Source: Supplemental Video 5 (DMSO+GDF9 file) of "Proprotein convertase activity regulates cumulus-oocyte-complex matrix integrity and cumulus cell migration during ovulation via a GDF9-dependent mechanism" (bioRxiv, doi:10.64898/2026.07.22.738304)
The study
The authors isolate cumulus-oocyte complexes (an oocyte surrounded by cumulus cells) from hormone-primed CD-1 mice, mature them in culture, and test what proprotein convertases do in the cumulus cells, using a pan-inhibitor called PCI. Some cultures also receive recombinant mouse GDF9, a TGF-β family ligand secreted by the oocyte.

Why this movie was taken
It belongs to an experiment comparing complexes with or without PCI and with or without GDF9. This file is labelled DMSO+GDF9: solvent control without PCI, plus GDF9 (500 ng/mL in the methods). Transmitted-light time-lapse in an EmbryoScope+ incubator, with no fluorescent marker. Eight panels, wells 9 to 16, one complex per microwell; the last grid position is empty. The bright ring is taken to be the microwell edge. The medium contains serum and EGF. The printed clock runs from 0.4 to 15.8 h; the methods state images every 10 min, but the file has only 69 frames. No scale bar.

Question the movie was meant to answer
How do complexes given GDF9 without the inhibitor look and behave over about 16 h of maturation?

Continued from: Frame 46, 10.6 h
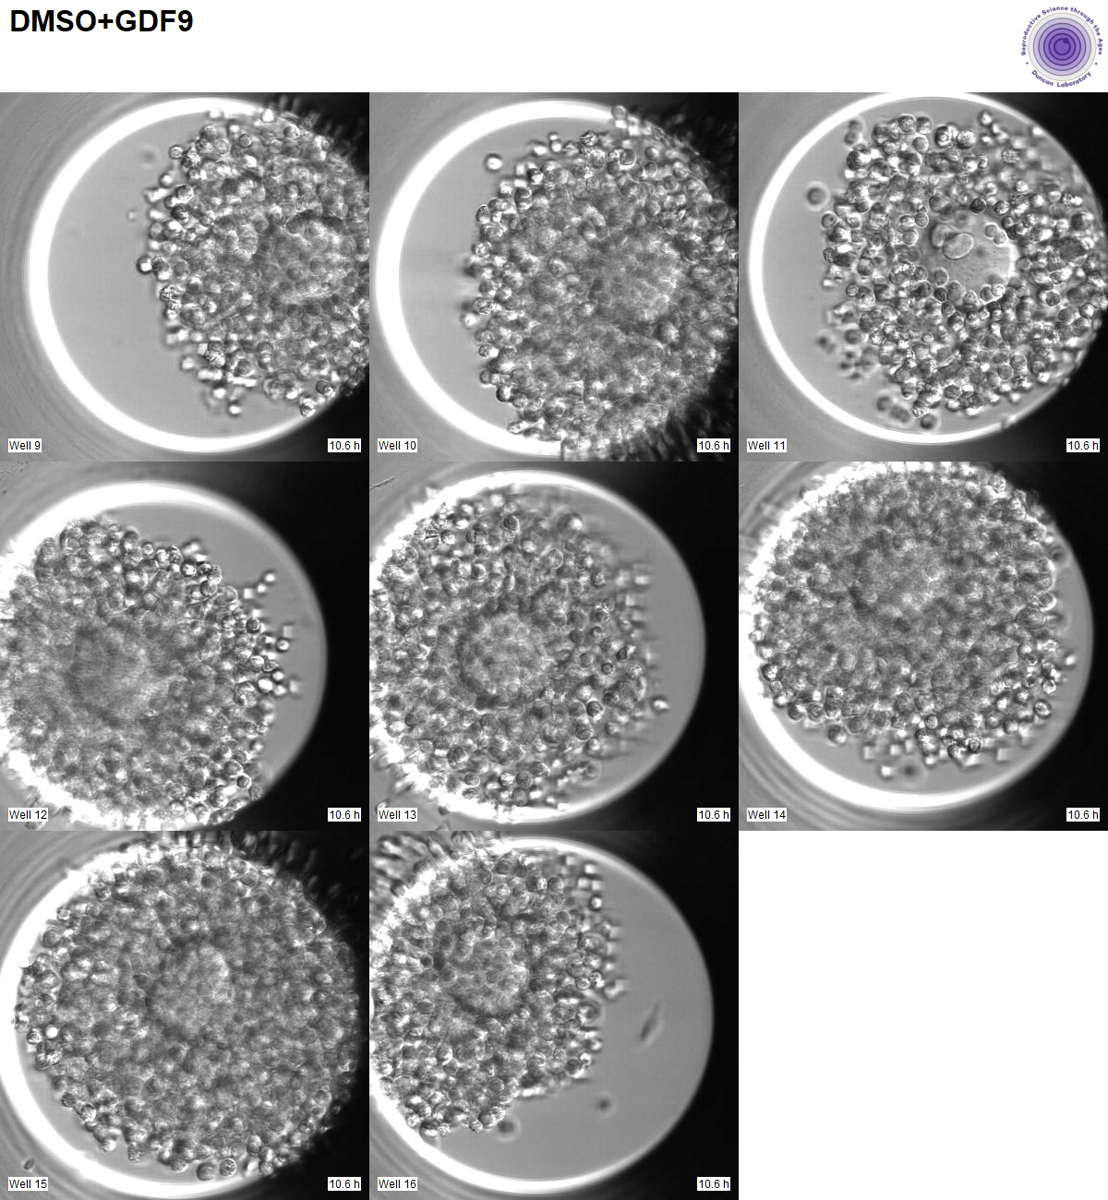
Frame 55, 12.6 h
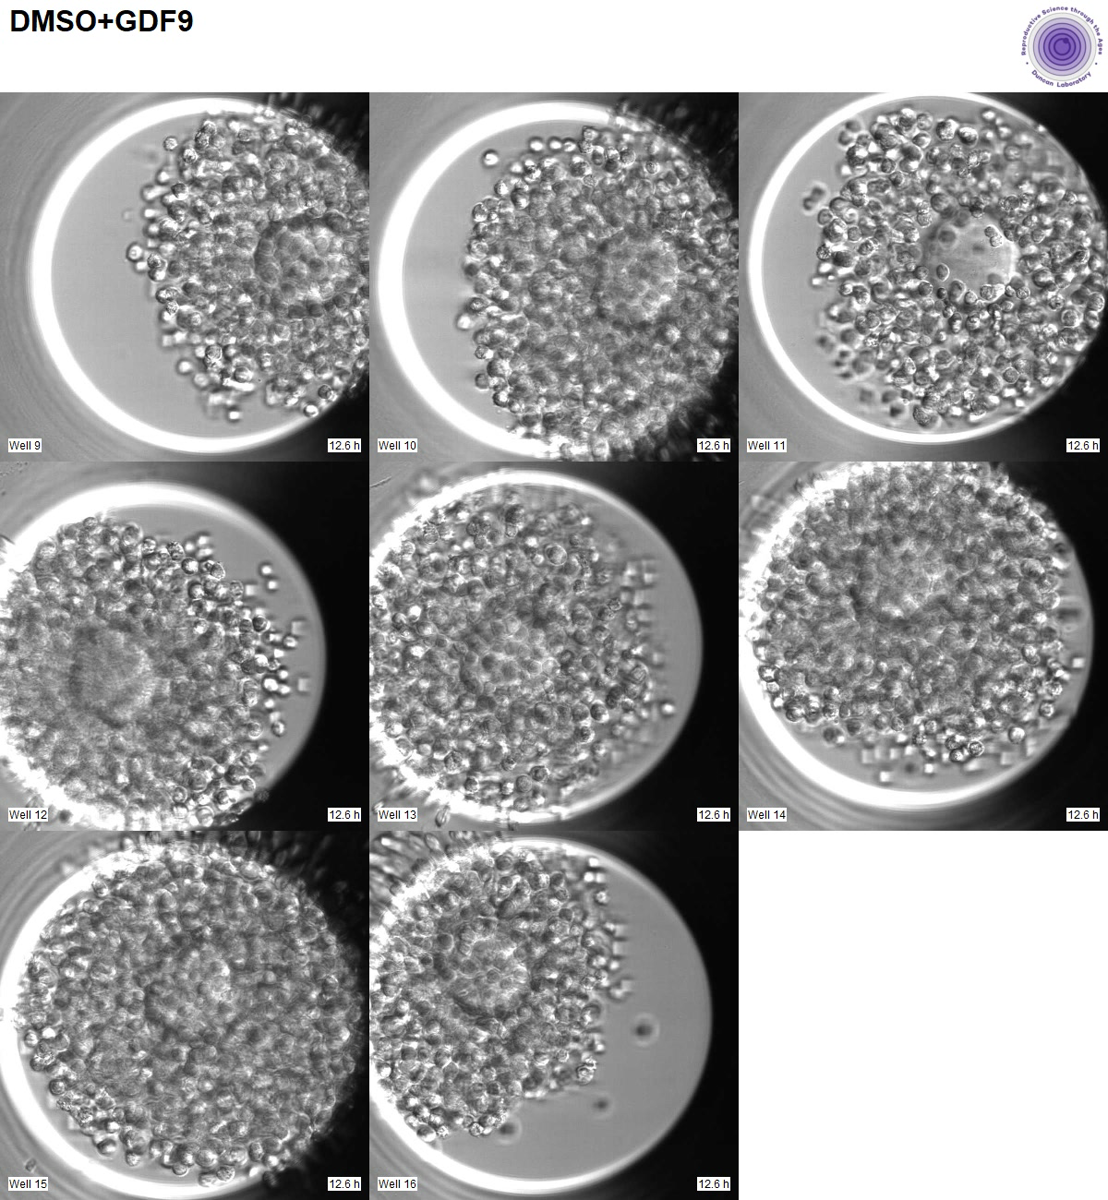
Expansion is close to a plateau: the complexes widen by only a few percent, mainly as rim cells in wells 9, 10 and 12 drift slightly outward while the mass stays together; well 16 has already stopped. Hyaluronan production has probably fallen to little more than what maintains the matrix, though the microwell wall also confines wells 14 and 15. Proteolytic dispersal would free many cells, and there is no sign of that. Well 12 keeps several rim cells clear of the sharp edge, but they hold nearly fixed places, so unseen matrix probably still tethers them.

The touching cells over the oocyte stay distinct in wells 9 and 16 and become clearer in well 10, which supports a persistently cohesive inner cumulus. Well 13's mosaic is sharp near 11.5 h, then blurs slightly, so focus contributes to how clear it looks.

In well 11, the two-lobed body, probably the first polar body, slides toward the oocyte's margin from about 10.8 h and blurs, but stays faintly visible there. Movement under the zona or a focus shift would explain this, with no need for it to be lost.

Well 16's detached cell stays elongated until about 11.7 h, then rounds up by 12.0 h and remains round. This probably reflects lost adhesion; mitotic rounding or cell death is possible, but no division is seen.

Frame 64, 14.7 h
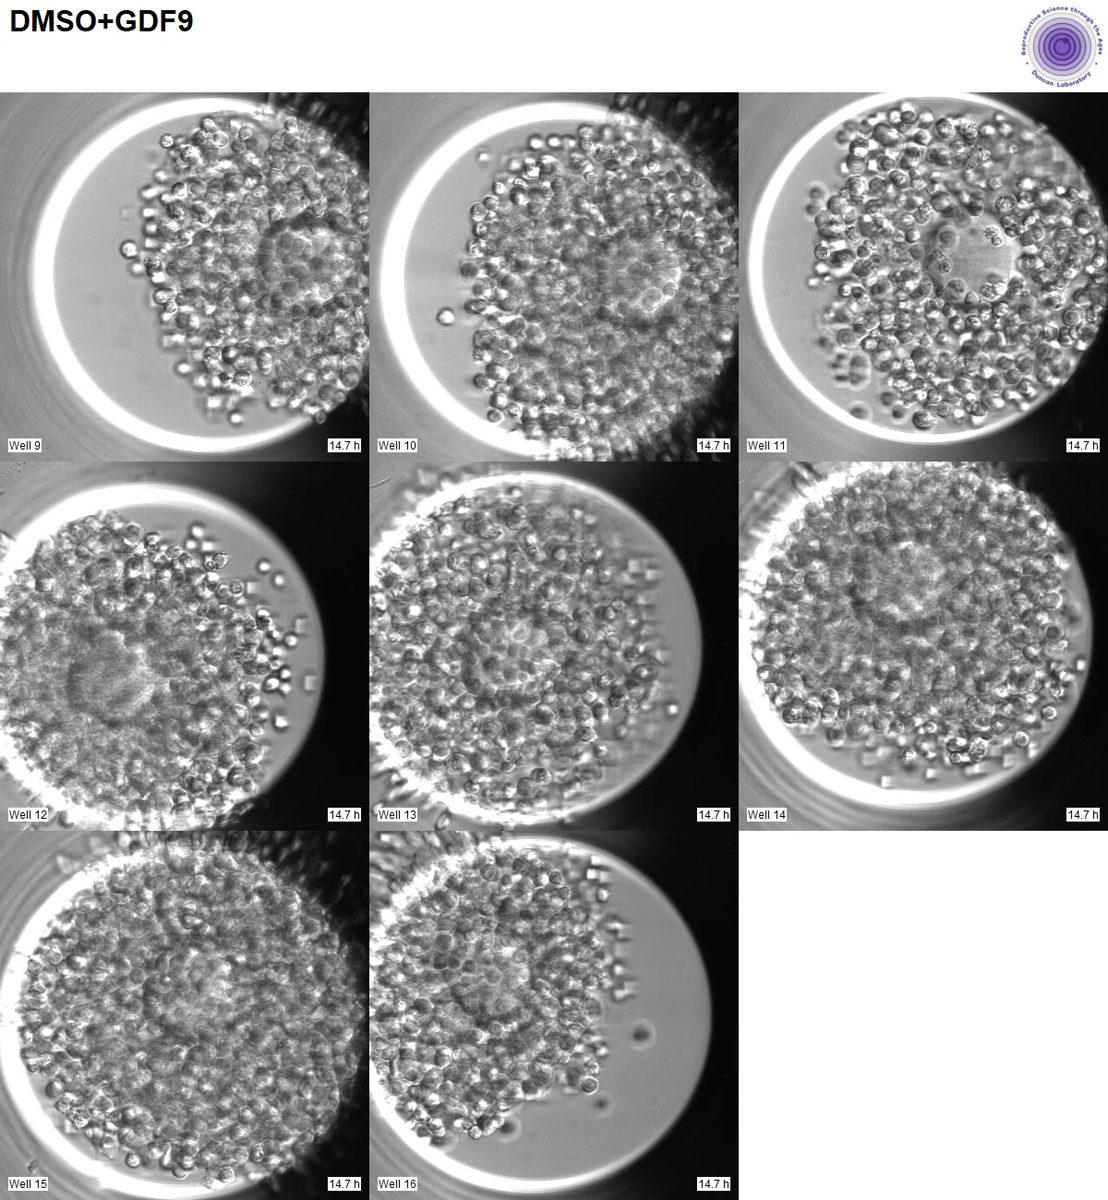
Expansion has reached its plateau: the complexes hold their size and cohesion, with border shifts too small to count as clear growth. Hyaluronan synthesis has probably fallen to little more than upkeep. Confinement cannot be the whole explanation, because wells 9 and 16 stop with free space beside them. One rim cell in well 10 works loose from about 14.0 h and sits roughly a cell's width clear of the mass. Well 12 still has several rim cells standing clear, as it did earlier, and they have hardly moved; elsewhere the matrix keeps nearly all its cells, so this is not general dispersal.

The cobblestone-like cells over the oocytes of wells 9, 10, 13 and 16 persist, still touching one another while the outer cells stay separate. Their survival through the plateau strengthens the case that the innermost cumulus remains attached to itself and the zona, perhaps through residual junctions. Small changes in their sharpness, as in wells 13 and 16, probably come from slow settling or rotation.

Well 16's detached cell has stayed round since 12.0 h without dividing, making mitosis unlikely; lost adhesion or death remains possible. Well 11's probable polar body is now too blurred to follow, and none is identifiable in the other wells.

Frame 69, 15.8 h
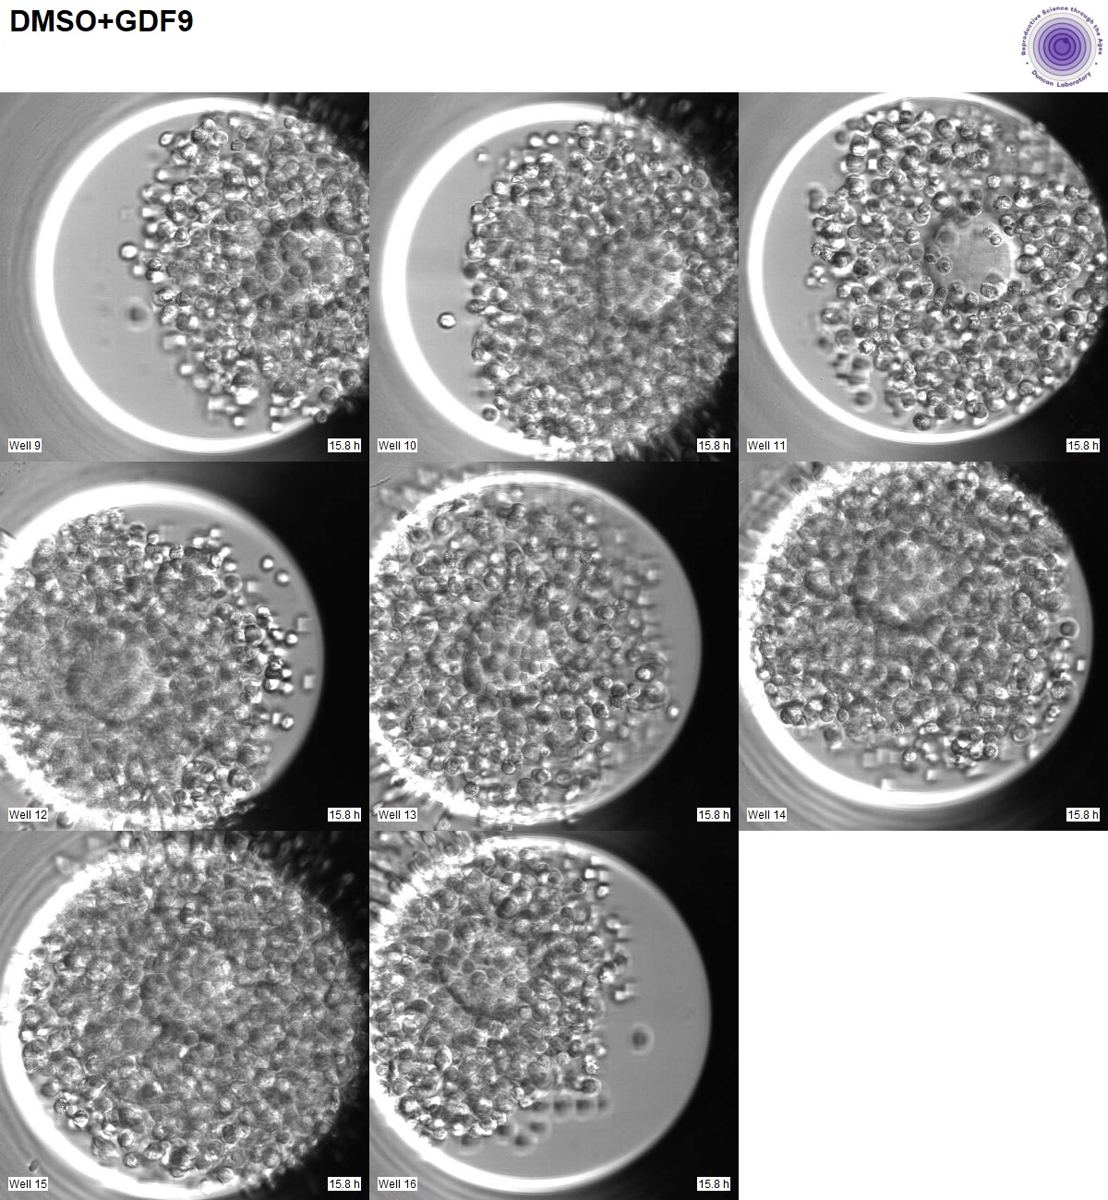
The cumulus matrix still holds at its plateau, but its margin is beginning to give locally. In well 16, two cells appear just outside one free edge at 15.1 h, and by 15.6 h a row of about eight lies along it. They are blurred in the same way as the detached cell resting on the well floor, so they are probably outer cells sliding out from beneath the complex, as local loss of crosslinking or settling under gravity could cause. The inhibitor-treated arm breaks up through the same kind of floor-level sheet, but there cells spread across the free space within an hour or so, whereas this spill stays small. A blurred cell also appears beside well 9 in the last frame, so its origin is unknown. Well 12's outlying rim cells have hardly moved.

Touching, cobblestone-like cells persist over the oocytes of wells 9, 10, 13 and 16 and are now clearer in well 14, supporting a more cohesive inner cumulus, though focus contributes.

By 15.8 h, then, all eight GDF9-supplied complexes have expanded and stayed largely intact. GDF9's own contribution cannot be read from this arm alone, and the final meiotic outcome is hidden in most wells.

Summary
In these cumulus-oocyte complexes, EGF and GDF9 signals are known to make cumulus cells build a crosslinked hyaluronan matrix. The matrix itself is unlabelled here, so its role is inferred from how the cells separate. At 0.4 h the cells are compact, although well 11 is thinner and looser. Nucleolus-like bodies in six oocytes vanish by 1.0 h, so germinal vesicle breakdown probably comes first. By 2.4 h the outer cells round and loosen, probably through contact and cytoskeletal changes before much matrix exists. Swelling is clear at the rim by 4.4 h and reaches deeper layers by 6.5 h. By 8.5 h cells stand apart through most of the cumulus, and well 15 is roughly one and a half times its starting width. Well 11's oocyte then shows a probable first polar body. Widening slows, and from 12.6 h it is near a plateau, probably as hyaluronan synthesis wanes, with walls adding resistance in some wells. Most cells stay together to 15.8 h, as crosslinking would predict, apart from a few standing clear and a local spill in well 16.

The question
The movie answers the question clearly for cumulus behaviour. All eight complexes expand from the rim inward, slow after about 8.5 h and stay largely cohesive; the 0.4, 4.4, 8.5, 12.6 and 15.8 h frames show this sequence. Even the poorly covered complex in well 11 expands. The answer is only partial for final size, because several complexes meet the wall or leave the image. Oocyte maturation is partly answered: breakdown of the germinal vesicle is likely in six oocytes and a first polar body is likely in one, but most outcomes are hidden. This arm alone cannot show what GDF9 adds. Beside it, the solvent arm without GDF9 expands and holds together much the same; all eight PCI complexes expand, then shed cells across the well floor from about 12–15 h; the PCI plus GDF9 complexes stay largely intact to 16 h. That comparison suggests convertase activity matters for keeping the matrix together late, and that added GDF9 can compensate for its loss.

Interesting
1. From about 8.5–10.6 h, cells over the oocytes of wells 9, 13 and 16 look touching and cobblestone-like while outer cells are separate; wells 10 and 14 follow. The innermost cumulus may keep junctions or zona attachments. Similar cells appear in the solvent and PCI plus GDF9 arms, so this is not specific to one treatment. Confidence is moderate, because focus contributes. Confocal stacks with membrane, connexin 43 and hyaluronan labels would test it.

2. In well 11 a jagged body appears over the oocyte at 8.3–8.5 h, rounds up and becomes two lobes by 9.0 h. Its timing and size fit a first polar body that divides or fragments; denuded oocytes reach extrusion at about 8.5 h [PMC10239409]. Confidence is fairly high for a polar body, lower for what the two lobes mean. DNA and membrane dyes would settle both.

3. Blurred cells gather beside well 16 from about 15.1 h, at the level of the well floor. This could be early local matrix weakening, since PCI complexes break up in a similar place, or cells slumping under gravity; a few similar cells lie beside solvent-only complexes. Confidence is low, from one well near the end. Longer imaging with z-stacks and labelled hyaluronan and TNFAIP6-transferred heavy chains would distinguish them.

